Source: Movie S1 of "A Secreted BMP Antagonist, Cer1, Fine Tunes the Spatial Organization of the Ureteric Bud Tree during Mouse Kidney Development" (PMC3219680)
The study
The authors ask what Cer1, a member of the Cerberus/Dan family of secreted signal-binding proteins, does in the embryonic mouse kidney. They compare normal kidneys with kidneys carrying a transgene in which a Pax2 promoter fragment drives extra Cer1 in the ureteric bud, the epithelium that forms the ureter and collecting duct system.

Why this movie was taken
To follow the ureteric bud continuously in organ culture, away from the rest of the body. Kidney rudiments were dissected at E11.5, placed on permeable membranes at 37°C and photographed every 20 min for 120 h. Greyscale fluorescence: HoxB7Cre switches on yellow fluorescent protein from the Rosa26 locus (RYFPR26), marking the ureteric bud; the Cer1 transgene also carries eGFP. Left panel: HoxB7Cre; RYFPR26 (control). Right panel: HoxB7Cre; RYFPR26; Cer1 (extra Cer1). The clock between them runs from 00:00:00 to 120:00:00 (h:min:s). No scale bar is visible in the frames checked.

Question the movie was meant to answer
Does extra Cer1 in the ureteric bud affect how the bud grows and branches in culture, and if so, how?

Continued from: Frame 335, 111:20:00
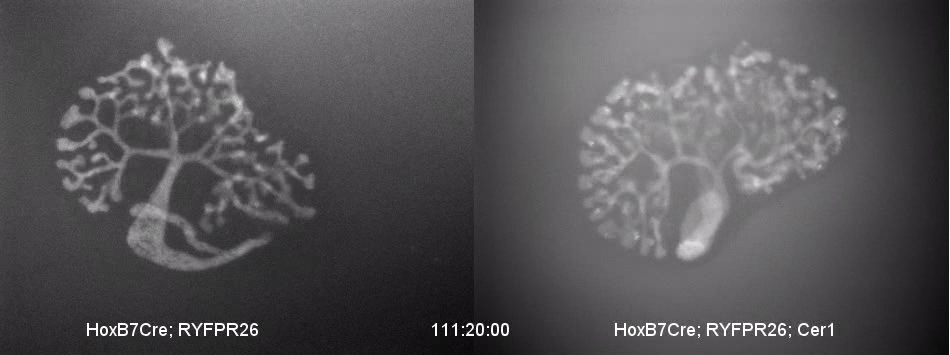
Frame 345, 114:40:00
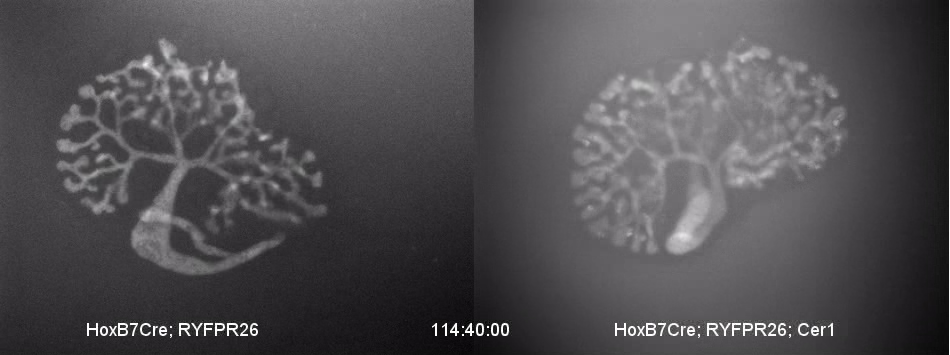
The Cer1 bud's folded base begins to slide apart, so its stalk and the tube lying over it can be told apart again. A narrow dark slit widens gradually below the main fork: on one side the slender stalk descends to an elbow, and on the other a fainter tube rises toward the crown, probably the folded-back duct. Between them, a bright band marks where the two still overlap and add their signals, and it narrows as they separate. This supports stacking of two tubes, rather than inward swelling of their walls, as the reason the loop closed. The trunk's lower end moves toward the puncta-rich flank, but the fork and crown move the same way, so most of this is drift of the rudiment on its membrane.

Both crowns keep expanding slowly, the control by about 4–5%, mainly as its lateral cluster moves outward, and the Cer1 crown by perhaps 2–3%. Established forks persist and no new split is clear in either, consistent with slow extension of existing branches late in culture.

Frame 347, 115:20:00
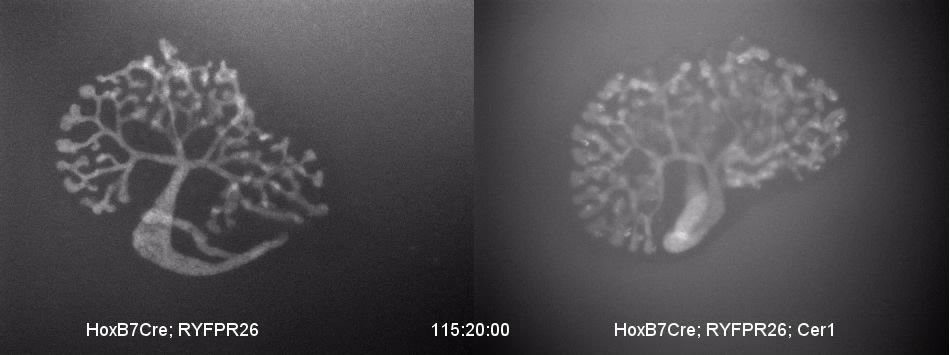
The Cer1 bud's two basal tubes keep sliding apart, while neither bud adds a branch or completes a split in these 40 minutes. The dark slit between the slender stalk and the fainter tube beside it becomes slightly wider and clearer through both steps, and that tube can be followed more easily toward the crown. The change is small, but it continues the earlier direction, so slow mechanical relaxation or settling of stacked tubes remains the likeliest cause; tissue growth would hardly separate them this quickly.

The Cer1 signal dims at 115:00 together with its background and recovers by 115:20 with the same tips and arms, so illumination or exposure, and not YFP loss or cell death, explains the dip. The control keeps its forks, lateral cluster and overlapping basal tubes, with no measurable expansion. This interval adds no evidence about Cer1's effect on branching.

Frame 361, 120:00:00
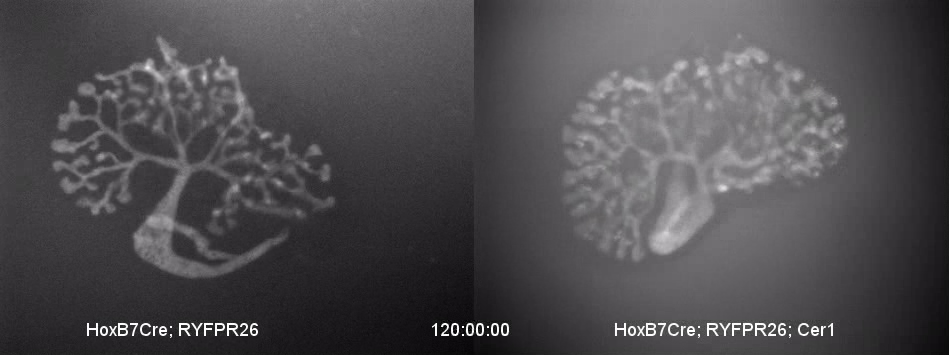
The Cer1 bud's basal trunk spreads out as its stacked tubes keep rearranging. The bright band of overlap thins steadily to a narrow streak, while dimmer epithelium widens beside it and the faint tube toward the crown broadens, narrowing the gap beside it. The overlap is therefore shrinking as the tubes slide apart or flatten; the slit partly fills in its lower stretch, so they do not simply separate. Lumen dilation could contribute but is not resolved.

Both crowns widen by about 3–4%, mostly by outward movement of outer branches, with established forks retained and no clear new split.

After five days, extra Cer1 has allowed repeated branching and left a denser-looking crown on a shorter, folded base. From the main fork to the far end of the base, the two rudiments began about equally long; the control's path is now between four and five times its starting length, the Cer1 bud's a little under twice. This points to reduced stalk elongation with extra Cer1, but duct lies along both stalks, folding shortens the Cer1 base in view, and one kidney per genotype with an unequal start leaves it unproven.

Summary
The ureteric bud builds the collecting-duct tree by repeated tip swelling, flattening and splitting. From other work, mesenchymal GDNF acting through Ret guides cells into new tips (PMC4760680), and BMP4 interferes with branching and supports stalk elongation (PMC3084290); Cer1 could shift the balance by binding secreted ligands. At 0 h the Cer1 bud already had two ampullae, while the control head was still lopsided, becoming a clear T by about 6 h. Both started second branches by about 12 h, completed them by about 27 h, and formed further generations by 43–73 h. Growth stayed concentrated at the periphery while the main forks persisted, consistent with tip-focused growth, although cell division was not resolved. After about 77 h, outward extension of branches dominated and new splits became hard to see. Meanwhile, the basal tubes thickened in both and the control's lengthened into a long arc. The Cer1 stalk and its folded-back duct formed a loop that closed abruptly at about 103 h, then rearranged until 120 h, leaving a dense crown on a folded base.

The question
The movie answers this partly. It shows clearly that extra Cer1 does not stop growth or repeated branching (12:40, 73:00, 120:00). The Cer1 tree appears differently organised. Its tips are more crowded at 73:00 and 95:40. Its stalk also lengthens less: from fork to far end of the base, both start about equal, the control reaches nearly twice the Cer1 length by 92:40, before the loop closed, and by 120:00 it has grown between four- and fivefold against just under twofold. Denser branching with less stalk elongation is therefore the best reading, but unproven. The Cer1 bud started ahead (00:00), branches overlap in depth, duct lies along both stalks, equal magnification is unverified, and folding distorts the Cer1 trunk after 103 h. With one kidney per genotype, stage-matched replicates with three-dimensional tip counts and stalk lengths are needed. The study's second movie, one E15.5 kidney per genotype reconstructed in three dimensions, also shows a denser Cer1 tree; its Cer1 ureter is wider but appears cut short, so length cannot be compared there.

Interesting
1. The control crown catches up in width: the Cer1 crown is roughly a fifth wider at 73 h, but they are nearly equal at 120 h, with Cer1 tips still packed closer. Cer1 might shorten segments between forks, or its early lead may simply fade. Confidence is moderate for the trend, low for the cause. Test with stage-matched segment measurements and recombinant BMP4 or Cer1.

2. Basal tubes thicken in both genotypes, and the Cer1 loop closes within one 20-minute step at about 103 h, together with folding of the nearby flank. Fluid-filled lumens or epithelial growth could explain the slow thickening; a shift of the membrane or fluid edge better fits the sudden closure. Confidence is high for the shape changes, moderate for a mechanical closure, low for the cause of thickening. Test with confocal lumen staining, proliferation labelling and duct removal at dissection.

3. Bright puncta appear in a few Cer1 tips by about 27 h and dot many by 73 h, and the control shows some by about 86 h. They could be rounded or dying cells, overlapping epithelium or, in Cer1, cells with strong eGFP; dying bud cells were rare in other cultured kidneys (PMC4760680). Confidence is low. Test with cleaved caspase-3 staining, spectral separation of eGFP from YFP, and optical sectioning.

